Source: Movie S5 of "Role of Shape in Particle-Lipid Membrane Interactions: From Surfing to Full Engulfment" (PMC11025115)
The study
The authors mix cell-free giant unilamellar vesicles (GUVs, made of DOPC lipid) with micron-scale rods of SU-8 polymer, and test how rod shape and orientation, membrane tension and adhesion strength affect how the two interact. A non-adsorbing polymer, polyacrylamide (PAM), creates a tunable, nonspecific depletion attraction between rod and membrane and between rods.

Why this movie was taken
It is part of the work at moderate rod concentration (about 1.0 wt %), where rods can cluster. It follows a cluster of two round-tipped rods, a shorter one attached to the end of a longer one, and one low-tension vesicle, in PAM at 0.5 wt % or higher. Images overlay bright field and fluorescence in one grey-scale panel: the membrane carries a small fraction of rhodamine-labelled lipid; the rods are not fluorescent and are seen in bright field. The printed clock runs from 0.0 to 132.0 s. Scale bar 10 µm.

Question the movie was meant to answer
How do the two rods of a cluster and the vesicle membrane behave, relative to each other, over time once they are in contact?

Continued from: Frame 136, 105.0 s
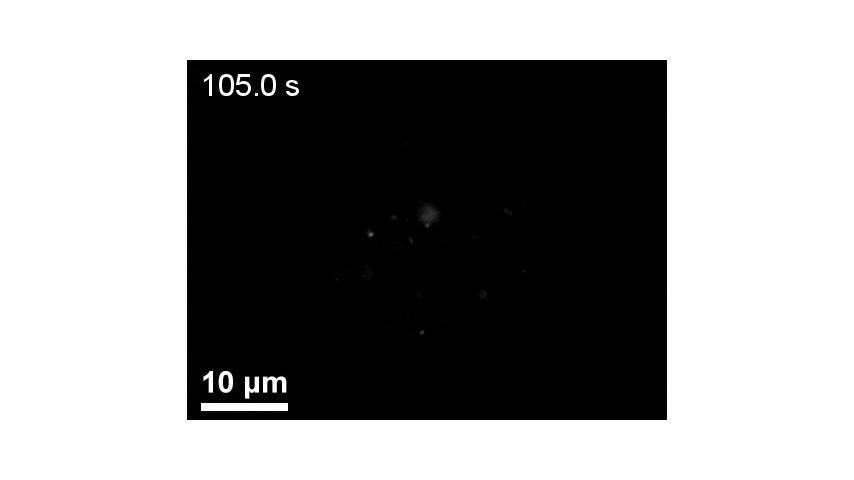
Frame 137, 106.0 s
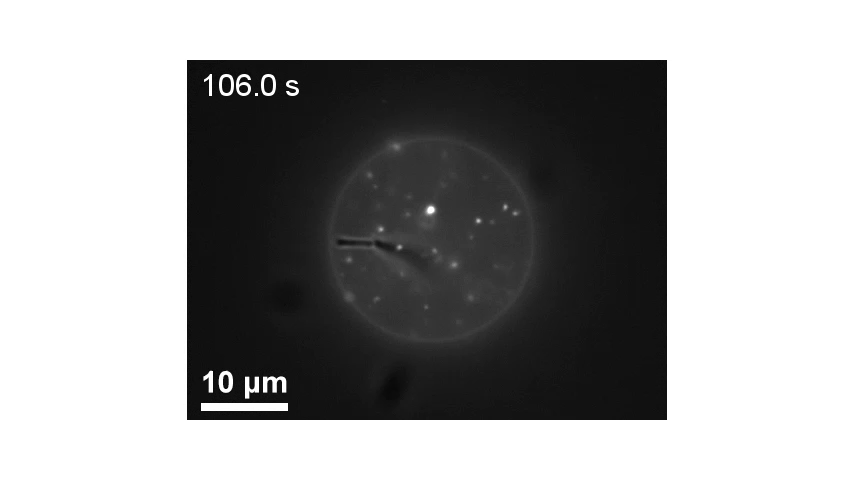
The vesicle has now very probably taken in the whole cluster: with bright-field contrast back, both rods lie inside the round contour. The shorter rod spans about 4 µm inward, with its outer tip roughly 0.8 µm inside the faint membrane line and nothing protruding. It is sharp along its length in the same plane as the contour, whereas the vesicle's upper or lower face would curve out of focus, so it is probably inside and not lying on top. That strengthens the inward slip inferred at 90 s.

Depletion probably paid for this, because wrapping the second flank adds contact area. No lipid sleeve is resolved, and the tip's closeness to the contour fits a remaining membrane neck, though pinching off cannot be excluded.

The rods stay joined end to end, bent only about 25° in projection, while the longer rod blurs inward as it slants through depth. The intact contour rules out rupture during the dark interval; its roughly 23.5 µm width probably reflects focus off the equator, not shrinkage.

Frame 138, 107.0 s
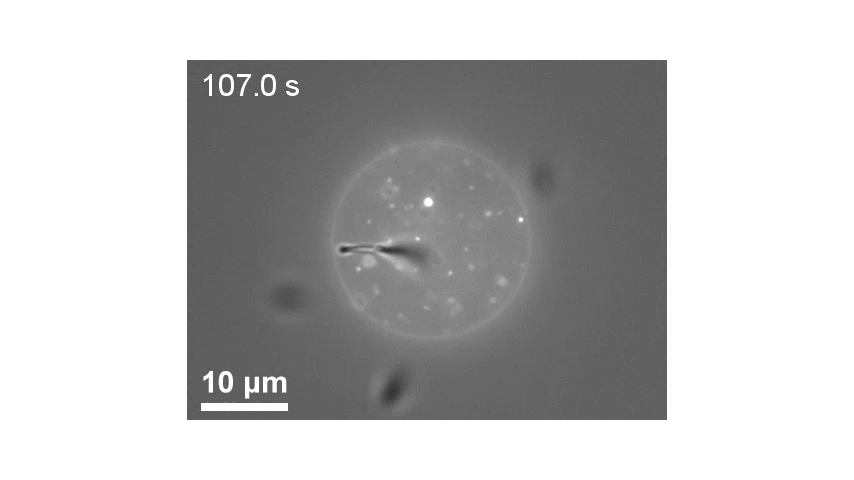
The whole cluster stays inside the vesicle and remains mobile. The shorter rod's outer tip has moved about 0.8–0.9 µm along the membrane since 106 s, yet still sits only about 0.8 µm inside the contour. Keeping that distance while sliding fits a short membrane neck drifting in the fluid bilayer, but one second of diffusion by a pinched-off, wrapped cluster near the membrane could look the same.

The joint moves with the shorter rod and stays sharp, while the projected bend narrows from about 25° to 10–15°. The rods remain end to end, so depletion probably still holds a bendable joint inside the vesicle. The longer rod's projection of about 5–6 µm fans out and blurs inward, consistent with a steep slant through depth; the pale streaks beside it are probably defocus fringes, not a lipid sleeve.

The vesicle stays round and sealed. Its contour narrows by nearly 1 µm about a fixed centre, which probably reflects refocusing, not shrinkage.

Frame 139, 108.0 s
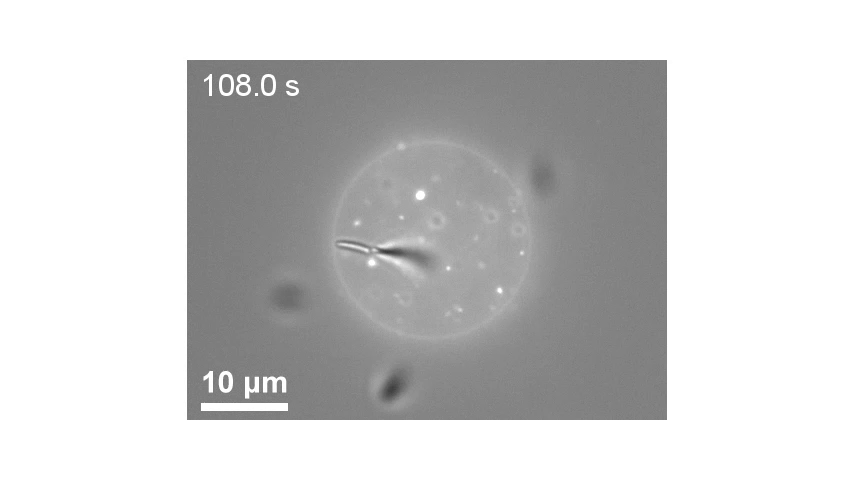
The cluster stays inside the vesicle and slides about half a micrometre back toward the membrane, bringing the shorter rod's outer tip to the contour with no resolved gap. Nothing clearly protrudes, so this is small motion and not expulsion. The constant 0.8 µm gap I used at 107 s as a hint of a neck was therefore probably incidental. Tip contact fits a short remaining neck, but a fully wrapped cluster drifting against the inner membrane could look the same.

The shorter rod turns roughly 10° and comes nearly into line with the longer rod, whose projected direction hardly changes. Depletion still holds the ends together while letting them pivot. The longer rod's inner end stays blurred, as expected if it still slants steeply through depth.

The shorter rod's new pale core probably reflects a small tilt or focus change, not a lipid sleeve. The vesicle stays round and sealed.

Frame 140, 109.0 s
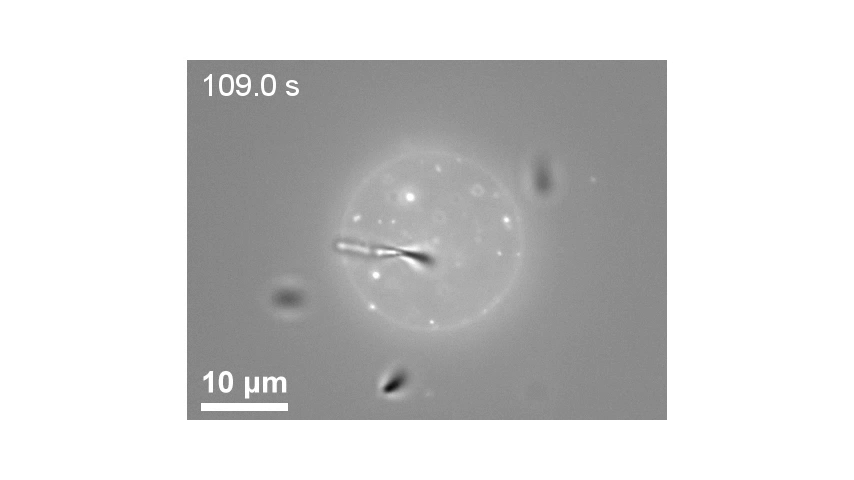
The cluster has probably barely moved, and the focal plane has shifted instead. The membrane contour narrows from about 22.5 to 20.5 µm around the same centre while a free rod outside sharpens, which fits a plane further from the vesicle's equator rather than shrinkage. The outer tip of the shorter rod holds its position within a few tenths of a micrometre. It now projects about half a micrometre past the contour because the contour moved, so this is not evidence of expulsion. The tip still seems to lie at the membrane, where a short neck or simple contact would look alike.

The sharpest part of the cluster moves about 3 µm inward, from near the joint into the longer rod, whose inner end clears as the shorter rod softens. This confirms a slant through depth, but the longer rod still projects to about 7 of its 9 µm. I should therefore correct "steeply" to a moderate slant, roughly 35–40°. The rods remain nearly aligned, consistent with depletion still holding them together.

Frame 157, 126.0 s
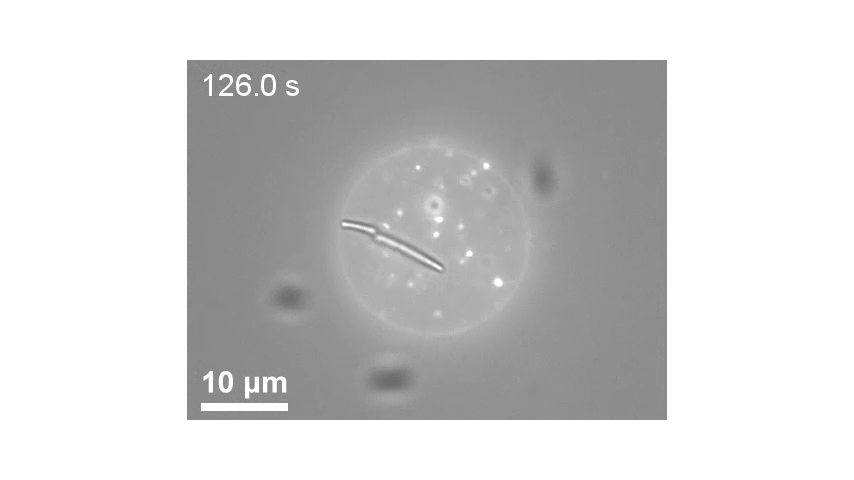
The cluster stays inside the vesicle, and its outer tip behaves as though tethered to the membrane. That tip slides roughly 2 µm along the contour by 115 s, then about 4 µm back by 126 s. It lies about 1 µm inside at 112–114 s and otherwise at or near the contour. This favours a remaining neck sliding in the fluid bilayer over the pinched-off cluster I kept open, though membrane contact alone could still hold it.

The inner part swings about 50° between 115 and 126 s, probably thermally. The joint bends by about 60° at 112 s, stays bent by about 50° through 114 s, and flexes the other way by 118 s without parting, as expected of a depletion-held hinge.

By 126 s both rods are sharp along their whole length together with the contour, reaching near the vesicle's centre, which argues strongly against lying on a face. The span is about 12.5 µm, close to the sum of the two rods, so they now sit end to end with almost no overlap, unlike the flank-to-flank cluster that first met the membrane. No lipid sleeve is resolved, and the vesicle stays round and sealed.

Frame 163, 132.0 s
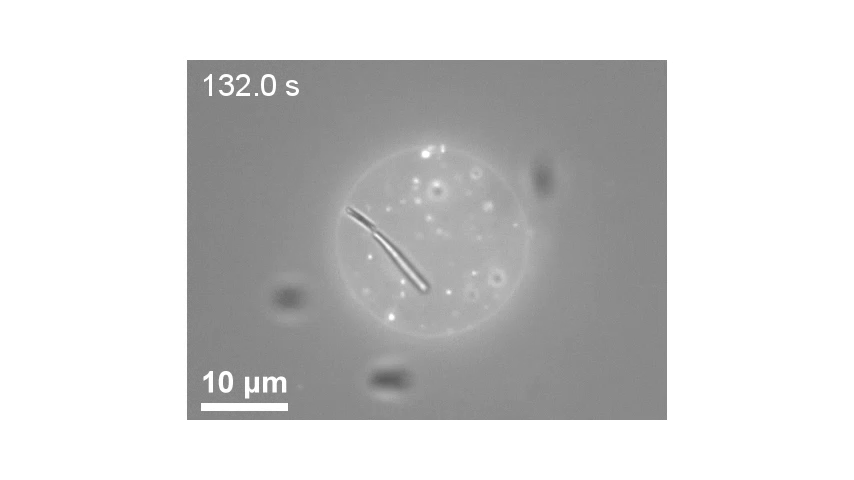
The fully internalised cluster keeps moving as one jointed body, its outer tip still tethered at or just inside the membrane. Both rods turn about 20–25° the same way, unevenly and fastest after 130 s, while the joint stays nearly fixed and the outer tip slides almost 2 µm along the contour. This fits thermal swinging around a neck in a fluid bilayer, though simple membrane contact cannot be excluded. The rods remain end to end, bent by only about 10°, as depletion would hold them. The shorter rod's fading and darkening probably reflects tilt.

The longer rod looks clearly curved at 128 s while sharp, and straighter by 131 s. This supports a permanently slightly curved rod rolling about its axis, without the membrane bending it.

The vesicle stays round and sealed, with no expulsion. Overall, the longer rod entered abruptly and slid along its partner, the shorter followed much later, and joint and vesicle survived. Membrane around the rods is seen at best as the faint streak at 37 s and is otherwise inferred.

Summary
PAM coils excluded from gaps between surfaces push rod against rod and rod against bilayer, without receptors. Adhesion gained along a flank can pay for bending and drawing in a slack membrane. At 0–5 s the shorter rod (about 4.3 µm) lay flank to flank along the rear of the longer one (about 9 µm), and only the longer tip met the vesicle. Between 5 and 6 s the longer rod moved inside the outline and slid along its partner: their overlap fell to about 2 µm at once and about 1 µm by 16 s, while the shorter rod stayed outside. From 6 to 87 s the longer rod reached roughly 9 µm inward and swung about its entry site, and the joint flexed, at times near a right angle (40 s), without parting. Between 87 and 88 s the shorter rod probably swung in as well. The rods could not be followed from 97 to 105 s. At 106 s both lay inside the unbroken contour, and until 132 s they moved as one jointed body, with the outer tip at or near the membrane. The vesicle stayed round, with no sign of rupture. A faint lipid streak along the longer rod at 37 s is the only direct hint of the wrapping membrane.

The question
The movie answers this largely. The rods change from side by side to end to end, stay joined yet pivot, and enter in two abrupt steps: the longer rod at 5–6 s, the shorter probably at 87–88 s and clearly inside by 106 s. The authors' title card likewise calls this step-wise cooperative wrapping. Frames at 4, 8, 38, 106 and 132 s show the progression. Rods sharp together with the contour (36, 106 and 126 s) argue against their lying on an outer face. The movie does not resolve a sleeve around the shorter rod, prove that a neck remains, or show the second entry in focus. One event cannot establish how typical this order or the roughly 80 s delay is.

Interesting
1. Engulfment paused at the joint for about 80 s, whereas two single rods in another movie of this study entered in about a second without a pause. The step or bend between rods may be a wrapping barrier that thermal motion eventually overcomes; in receptor-bound dumbbell particles, wrapping also slows sharply where the membrane must cross the waist [PMC10214445]. The pause is clear, the cause here a guess. Compare single rods of equal total length with two-rod clusters, measuring waiting time against PAM concentration and tension.

2. Engulfment stripped away most of the rods' flank contact, from about 4.3 to 1 µm, without separating them. Membrane adhesion may compete with rod–rod depletion for the same surface, leaving a short, hinge-like end contact. The sliding is clear, the cause a guess. Vary the shorter rod's length and its initial overlap, and measure how far it slides and how long the second step waits.

3. The outer tip slid several micrometres along the membrane, never more than about 1 µm inside it, suggesting a mobile neck in the fluid bilayer. Confidence is moderate, since contact alone could look similar. Pull the cluster with optical tweezers, or test whether an external lipid quencher reaches the sleeve, alongside confocal imaging.

